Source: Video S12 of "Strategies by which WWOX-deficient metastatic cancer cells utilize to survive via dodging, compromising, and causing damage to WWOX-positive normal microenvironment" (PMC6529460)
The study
The authors seed two cell populations in the two chambers of an ibidi culture-insert, remove the insert to leave a gap of about 500 µm, and film the cells as they migrate towards each other. They compare cells with and without the tumour suppressor WWOX and follow migration, redox activity and cell death.

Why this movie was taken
According to its caption it is a control, with wild type (Wwox+/+) mouse embryonic fibroblasts on both sides, left and right. Cells were cultured overnight and stained with Redox Sensor Red CC-1, which reports redox activity, before time-lapse microscopy. Only red fluorescence is shown; Video S11 is the same experiment merged with bright field. The paper also uses propidium iodide to mark dying cells, but whether it contributes to this channel is not stated. No clock, scale bar or labels are visible in the frames supplied; the frame interval is not stated for this movie. The identification rests on caption and file order, as nothing in the frames confirms the genotypes.

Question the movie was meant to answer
Does the red redox signal change over time when the two populations face each other, and if so, where?

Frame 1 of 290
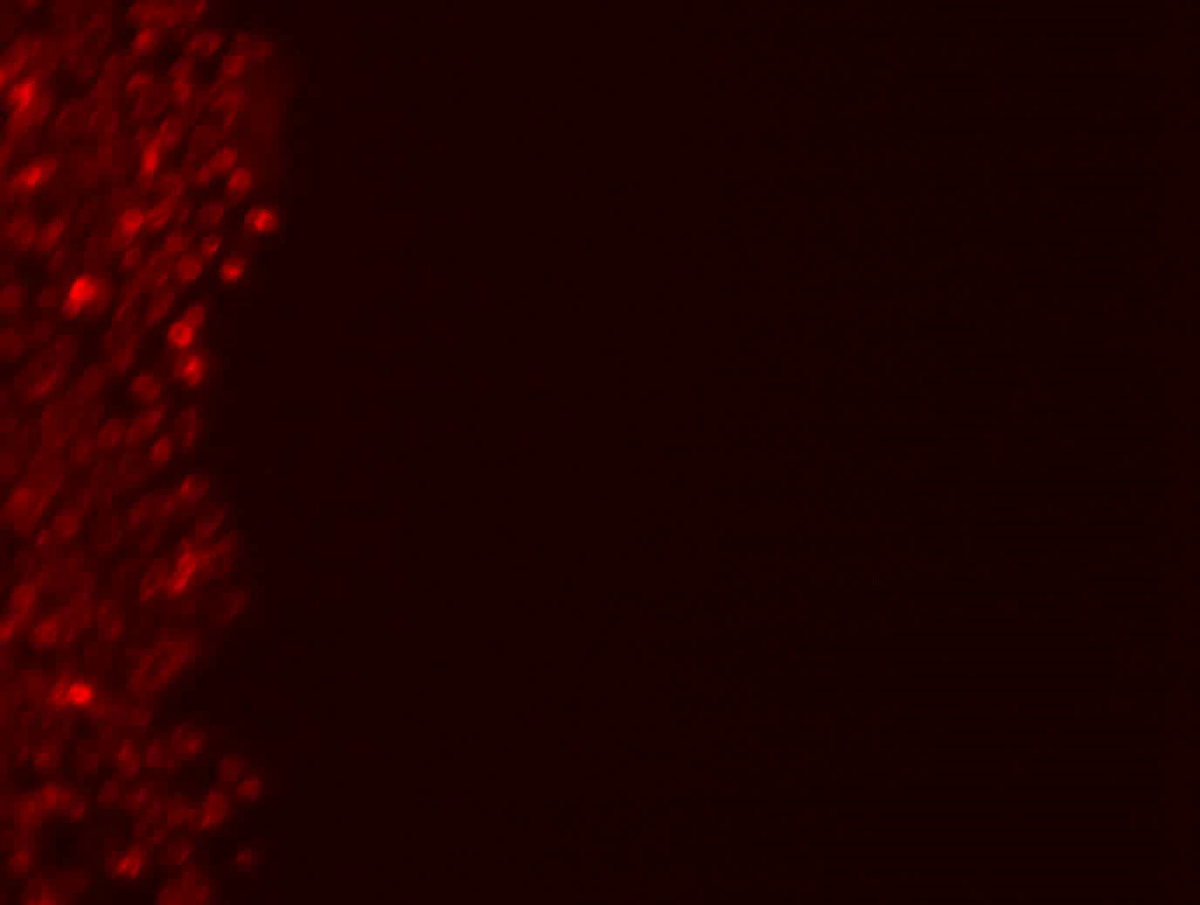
Mouse fibroblasts form a dense sheet that ends at a fairly sharp front, the border left by the culture insert. Fibroblasts normally respond to such free space by polarising, extending lamellipodia and crawling in, while contact with neighbours restrains those behind. Their mitochondria and oxidases constantly produce reactive oxygen species. Redox Sensor Red CC-1 enters cells in a reduced, non-fluorescent form and fluoresces once oxidised; in other work the oxidised dye collects in mitochondria or lysosomes, depending on growth state. Brightness therefore reflects oxidation, but also dye load, retention and cell thickness. This control asks whether that signal changes when two wild-type populations face each other.

At the start, most cells of this sheet carry modest dye signal. A few, some at the edge and some deep inside, are compact and much brighter; in the bright-field version of the same field (Video S11) these are mostly rounded cells among flat, polygonal neighbours. Rounding thickens the dye-filled cytoplasm, so they need not be more oxidised, and propidium iodide cannot be excluded. Bright field also shows the facing population already in place across the gap, yet it gives no detectable dye signal. The two sides therefore start very unequal, more likely through dye loading than genotype if both are wild type.

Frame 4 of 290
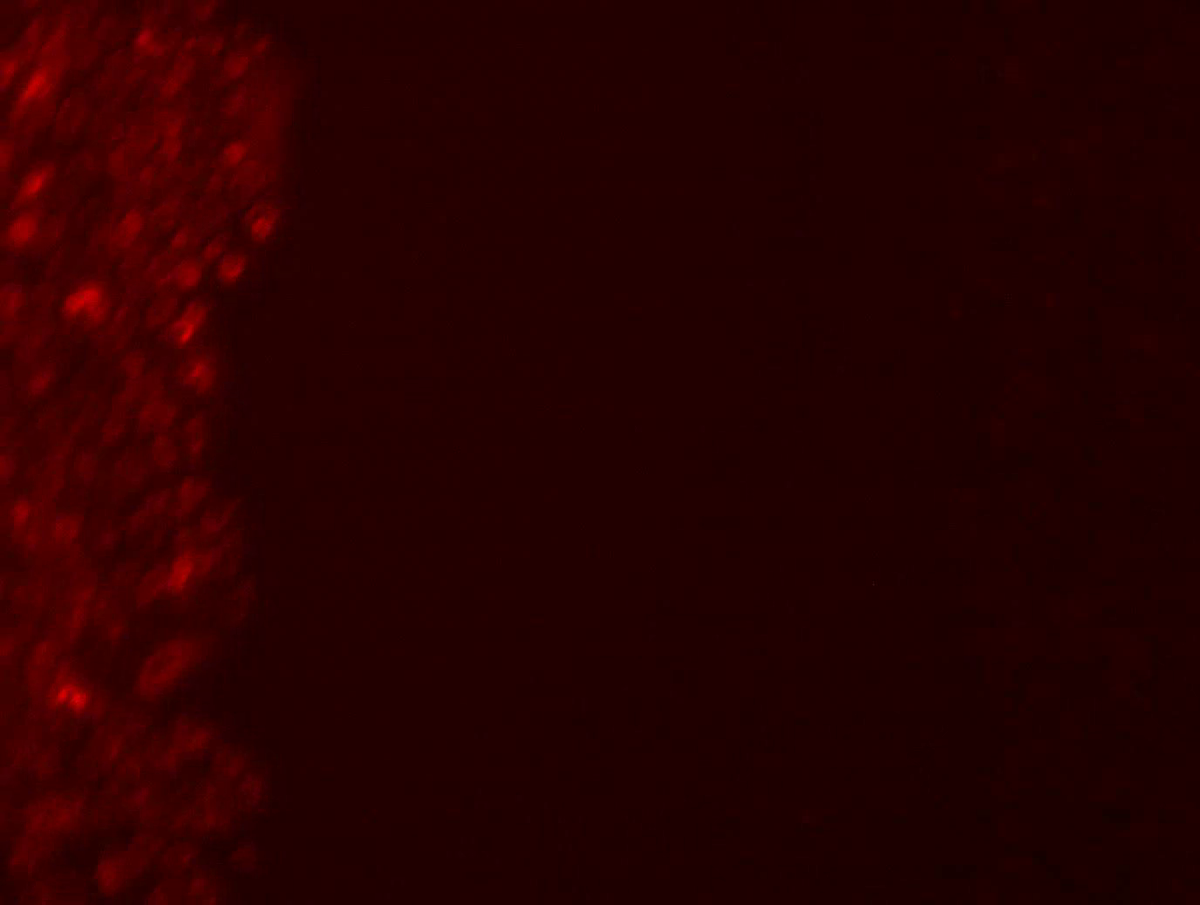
Rounded fibroblasts of the first sheet are flattening, and the front as a whole has barely advanced. In bright field (Video S11) several spheres at the edge and deeper settle into polygons, and one edge cell fans out towards the gap, so the ring-like bright cell that narrows, the bright cell that broadens and the dark spaces that fill are real reshaping rather than defocus. Spreading of this kind normally comes from actin-driven protrusion and new adhesions before net migration. The two adjacent bright spots could be a dividing cell, but also overlapping cells or redistributed dye.

Dye signal falls in several bright cells as they flatten, which would thin the dye-filled cytoplasm, so dimming need not mean less oxidation. The cell-free gap brightens too. This haze appears first beside the loaded sheet, at frame 3, and extends across the whole gap one frame later. That order suggests dye leaving the bright cells and spreading through the medium, though changed image scaling could contribute. It is not a redox response at the front.

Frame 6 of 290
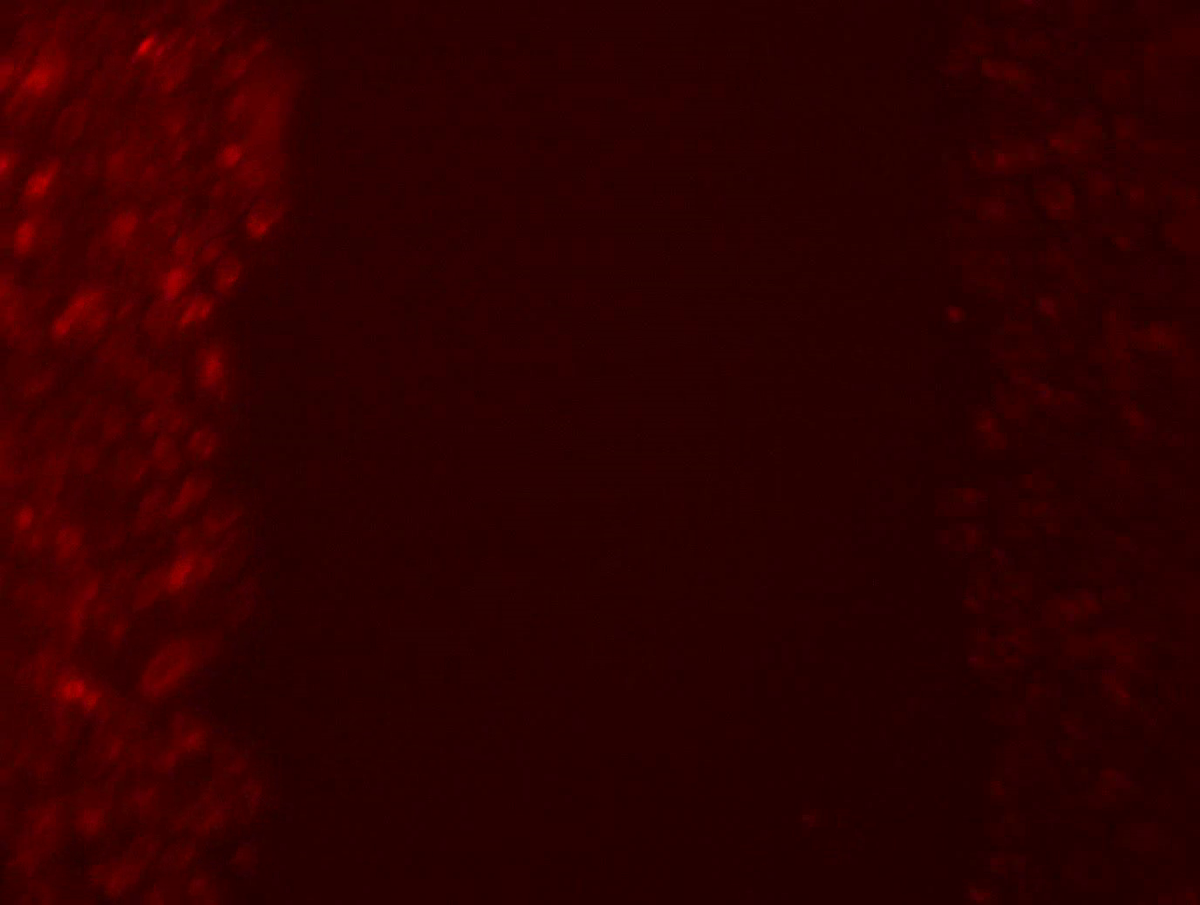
The facing fibroblast population now becomes visible through its dye signal. Its cells brighten together, from the edge to deep in the sheet, and many show as rings or small patches. A response to free space or to the opposite cells would be expected to start at the front, so this probably reflects dye entering and being oxidised in every cell. The haze in the gap, which began beside the first sheet, is now close to its brightest on both sides, while the first sheet loses contrast against it. The order fits dye released from the loaded sheet and taken up by the facing one, although a direct source in the medium is equally possible.

Because the first sheet does not brighten in parallel, a uniform gain change cannot explain the facing rise. A focus change is also unlikely, as the facing cells are equally sharp in bright field before and after they light up. The lag therefore points to unequal dye loading rather than genotype, if both sides are wild type.

Neither front advances measurably. In the brighter sheet the large cell behind the edge keeps elongating and dimming, consistent with continued spreading, while some neighbours brighten.

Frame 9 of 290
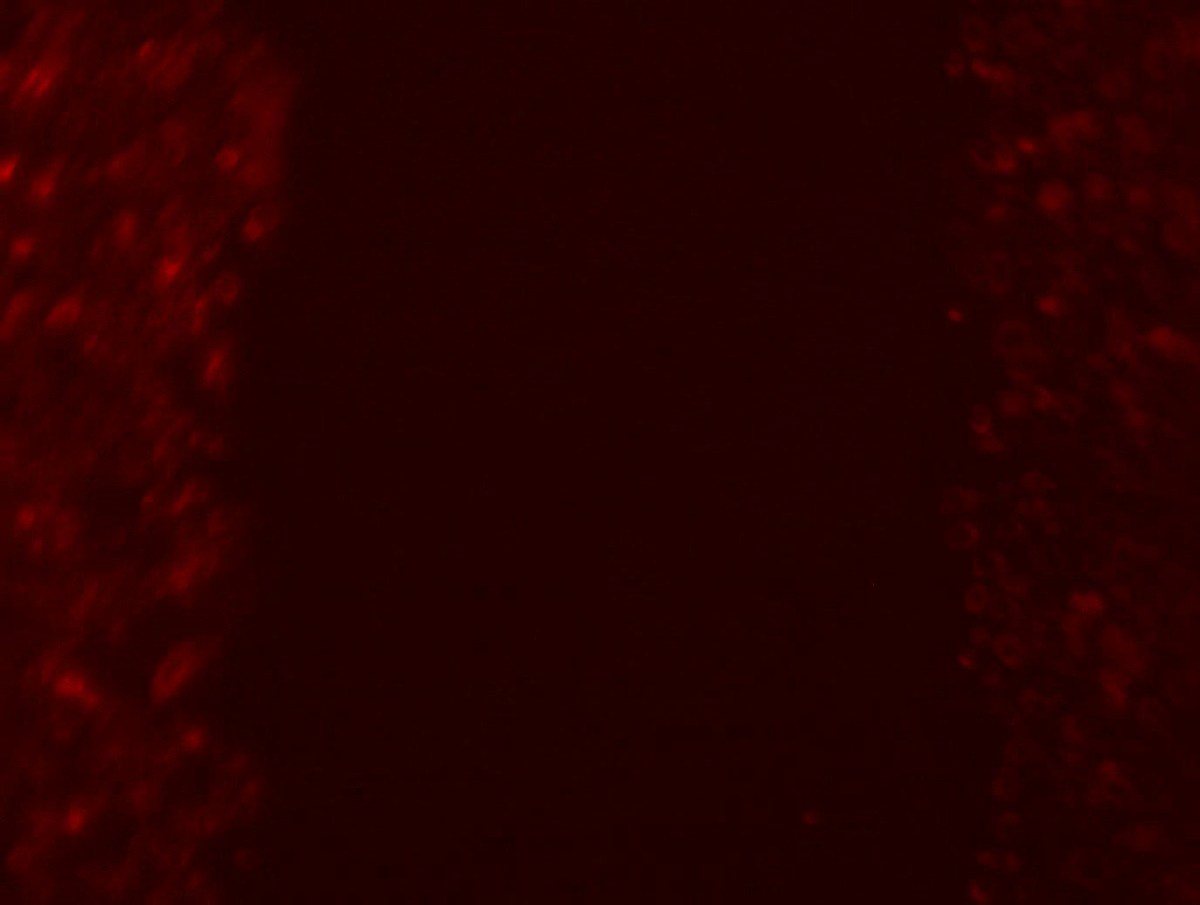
The two fibroblast populations now change in opposite directions: dye signal falls across the initially brighter sheet, by about a quarter relative to the gap, and roughly triples in the facing one, so a single gain change cannot explain both. In the facing sheet the rise runs from the edge to several cells deep. Many edge cells resolve as small rings, probably dye in organelles around a darker nucleus, while a ringed cell farther back fills in to a bright disc. This still suits continuing dye uptake and oxidation better than a response starting at the front. Sharpness in bright field stays steady on both sides, so a tilting focal plane is not needed. In the brighter sheet, spreading, bleaching or dye loss could lower the signal without less oxidation.

Cells in the brighter sheet keep remodelling: a broad bright patch shrinks to a short streak, and an edge cell in the notch of the border spreads a flat lamella into the space, a local gain of about one cell width. Elsewhere neither front clearly advances. The haze in the gap fades, as expected if dye in the medium is taken up, diluted or bleached.

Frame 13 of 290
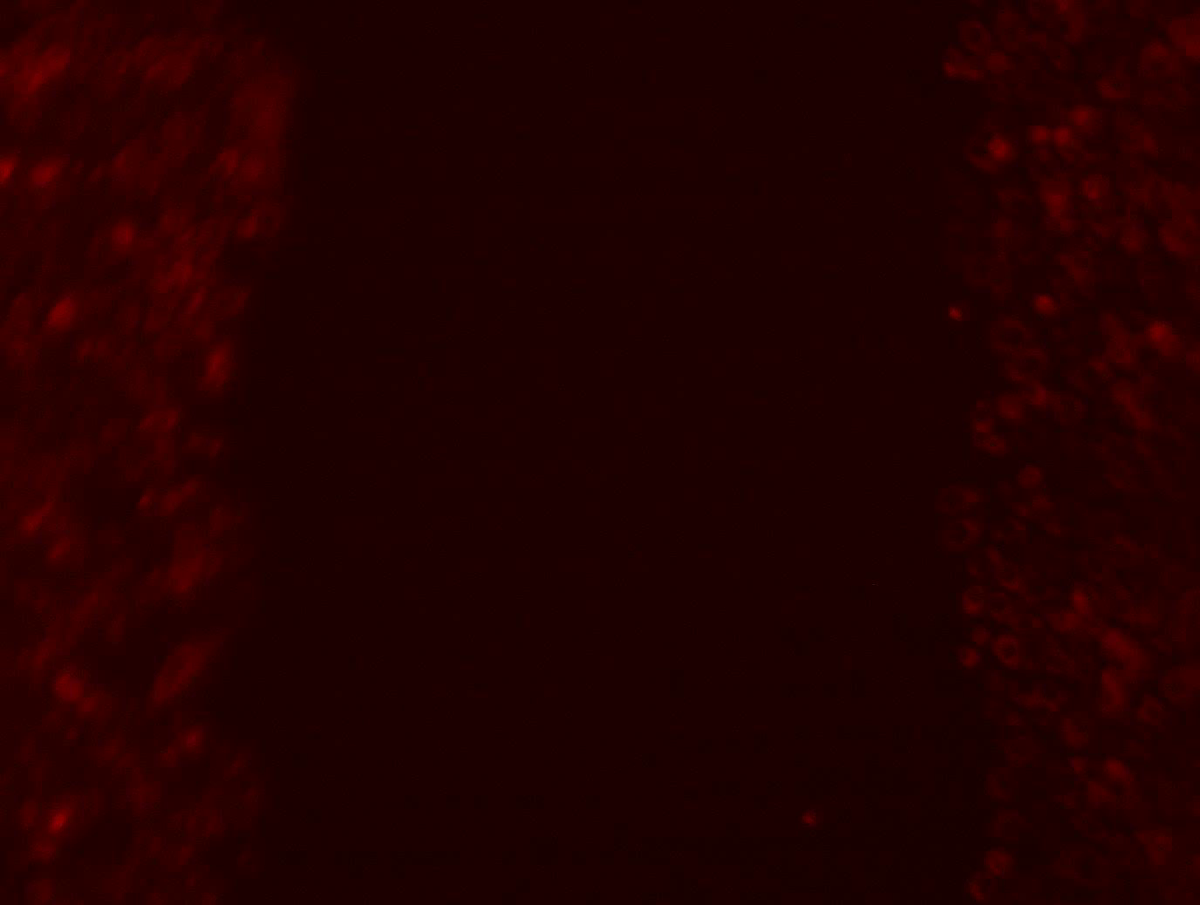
The two fibroblast sheets keep diverging. Dye signal rises across the facing sheet, at the edge and several cells deep, while the first sheet gradually dims. An isolated body in the gap also brightens without moving. In bright field it is a small ring-like particle, only about half as wide as a rounded cell, present since the start, so it is probably debris or a dead remnant that binds dye. Its rise therefore says that signal can appear without a living, contacting cell, rather than showing oxidation in a lone fibroblast. The gap darkens, so background is not the cause.

Individual cells do not simply follow their sheet: the facing cell that had filled to a disc becomes a narrower, dimmer patch while neighbours brighten, probably through shape change or dye redistribution. One flat facing cell near the edge breaks up in bright field into a cluster of small blebs, which resembles early cell death without being marked in the dye channel. In the first sheet a compact bright cell fades into its neighbours, consistent with flattening, dye loss or bleaching. Both fronts stay essentially in place apart from local spreading, so these changes precede any clear gap closure.

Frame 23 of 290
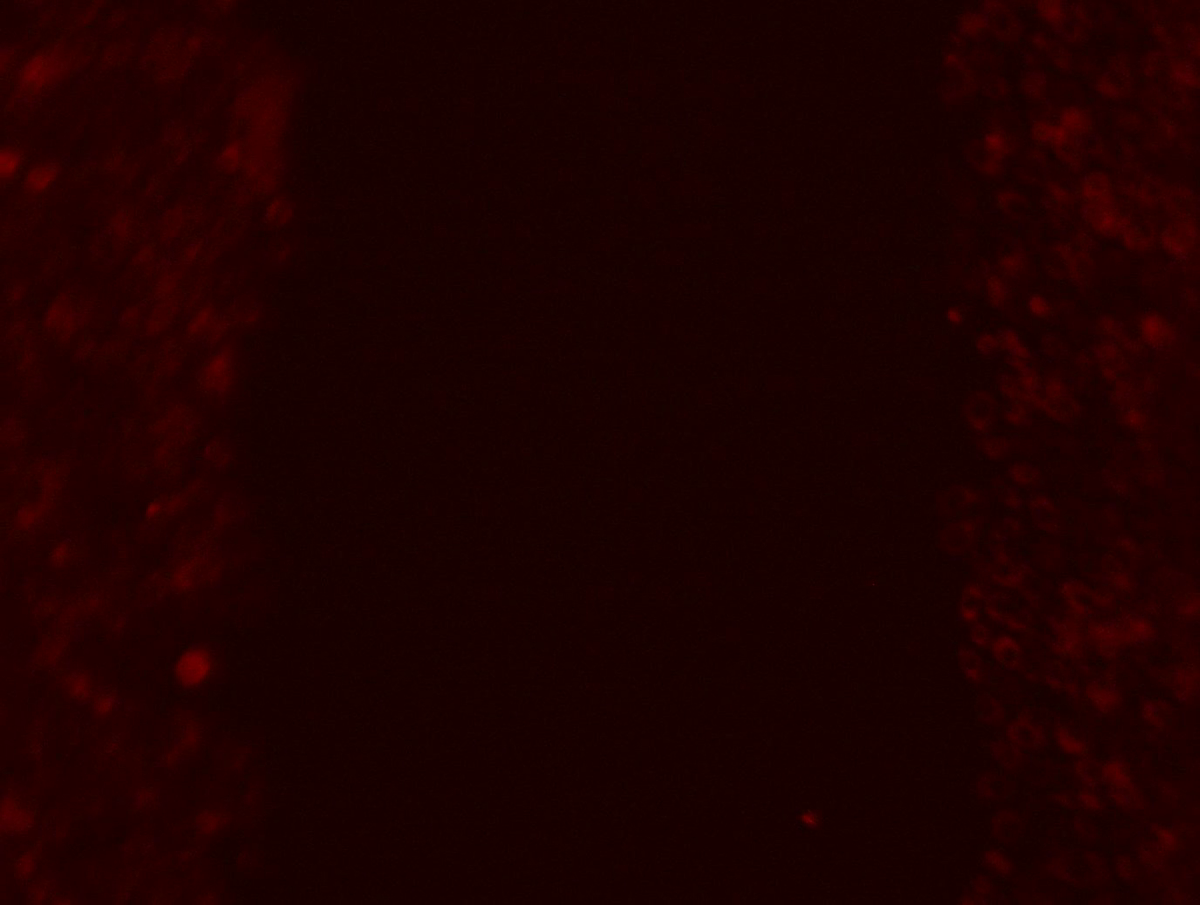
A large spindle-shaped fibroblast just behind the first sheet's front abruptly rounds up. It stays elongated and oblique until frame 19, is a thin spindle at frame 20 and an oval by frame 21, which takes down its lamella within two frames. This suits entry into mitosis, when cells generally dismantle adhesions and RhoA-driven actomyosin tension and rising internal pressure round them up. Detachment or early death could look alike; daughters would support division, whereas shrinkage or fragmentation would support death. Its peak dye signal above the surroundings more than doubles over the same two frames. Rounding thickens the dye-filled cytoplasm, so this jump need not mean oxidation, although a propidium iodide contribution cannot be excluded.

Its neighbours keep dimming gradually at the edge and deeper in, as expected from bleaching, dye loss or spreading. The facing sheet's rise has levelled off, with cells there brightening or fading individually, so dye uptake and oxidation may be nearing balance with loss. The first sheet has filled the notch in its border by spreading, while the facing front stays put, and no redox change is centred on the facing edges.

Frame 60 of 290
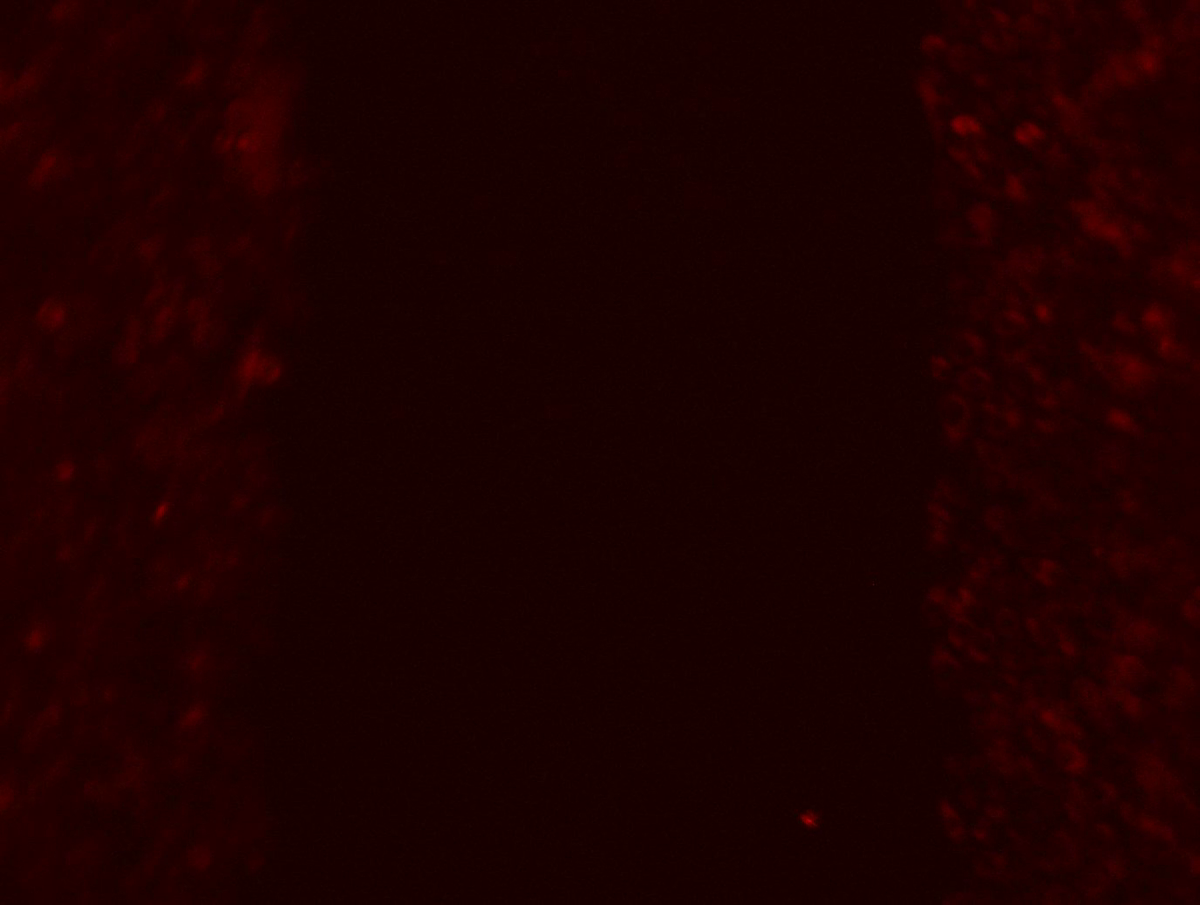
Both fibroblast populations have now begun to invade the gap, which is about a tenth narrower. The facing sheet advances by up to a cell diameter along most of its border, the first sheet more unevenly: an oblique cell creeps forward with a rounder partner until they sit at its edge. Net forward crawling presumably reflects lamellipodial protrusion and adhesion turnover, which this dye does not resolve.

The rounded cell near the first front does not divide normally. In bright field it pushes out lobes at frames 29–31, breaks into a mass of small blebs, then gathers into a few round bodies; by the end a flat cell lies there with a small dark body beside it. Violent blebbing resembles apoptosis, yet respreading suggests that at least part survived, as in a failed division. Ordinary neighbours do divide: two round up with a visible plate and split into two at frames 31–34. They carry no more dye signal than the sheet around them, so rounding alone does not make a cell bright.

Dye signal falls in the first sheet until about frame 40, then levels. Some facing cells near the front brighten, but so do others deeper in, so no redox band follows migration. The body in the gap neither spreads nor crawls, as expected of debris.

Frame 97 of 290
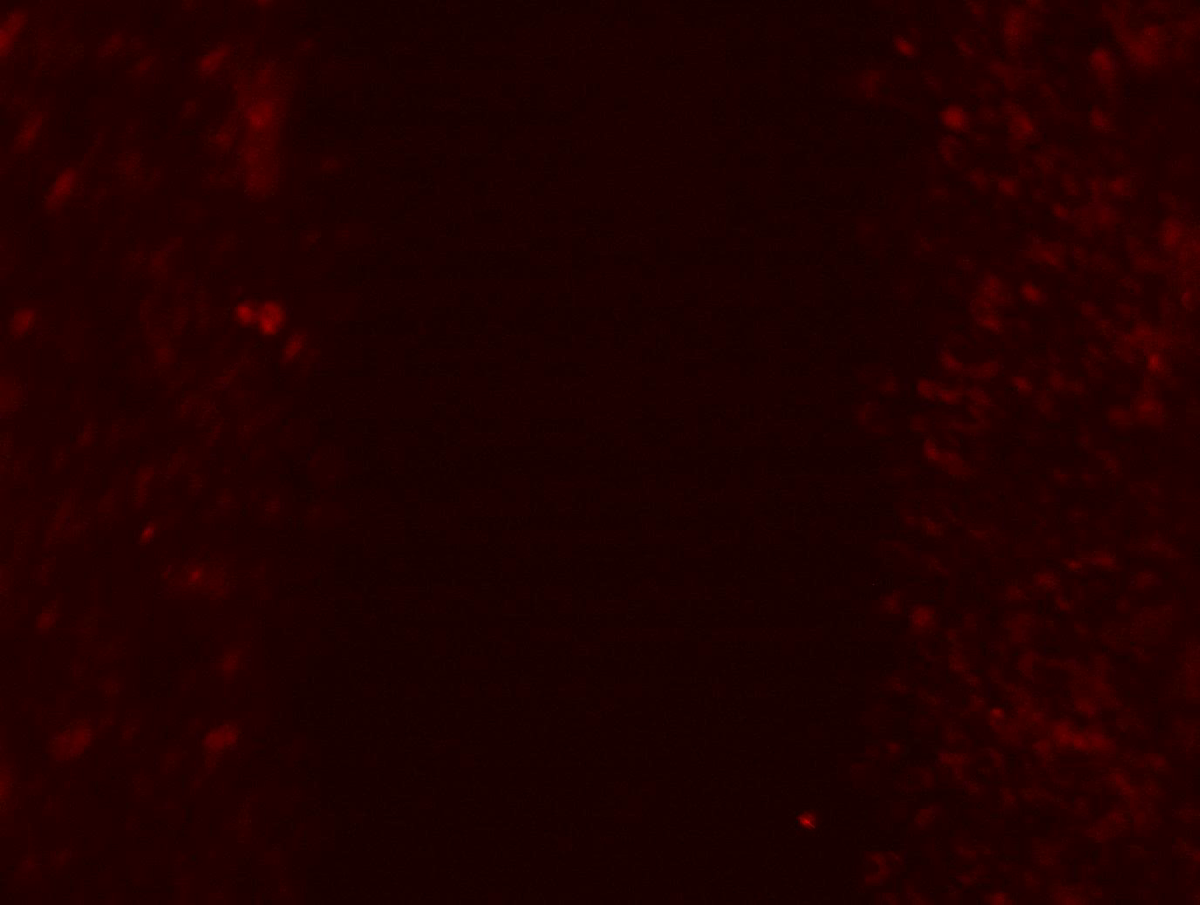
Both fibroblast sheets continue closing the gap, which has lost about a quarter of its width, and each front contributes about the same, one to two cell diameters. The cells leading them are mostly faint. Bright field shows that these leaders are flat and pointed, so thin cytoplasm could lower their dye signal without less oxidation; they give no sign of a redox rise driven by migration. First-side leaders move out past the large bright patch, which stays put. Bright cells appear singly in both sheets, including deep in the first.

At the first front, a large cell rounds up into a sphere at frames 81–87, well wider than ordinary dividing neighbours, then cleaves within a frame or two into three round bodies of similar size. By frame 97 two of them appear to merge again, leaving one large and one smaller body, with a flat oblique cell alongside. This fits a three-way division with failed cytokinesis rather than apoptotic blebbing. In other cells with doubled chromosome sets, division into three or more daughters is common [PMC6721694]; ploidy is not measured here. The merged body is the brightest, so signal again follows how dye is gathered. The stray body still does not migrate.

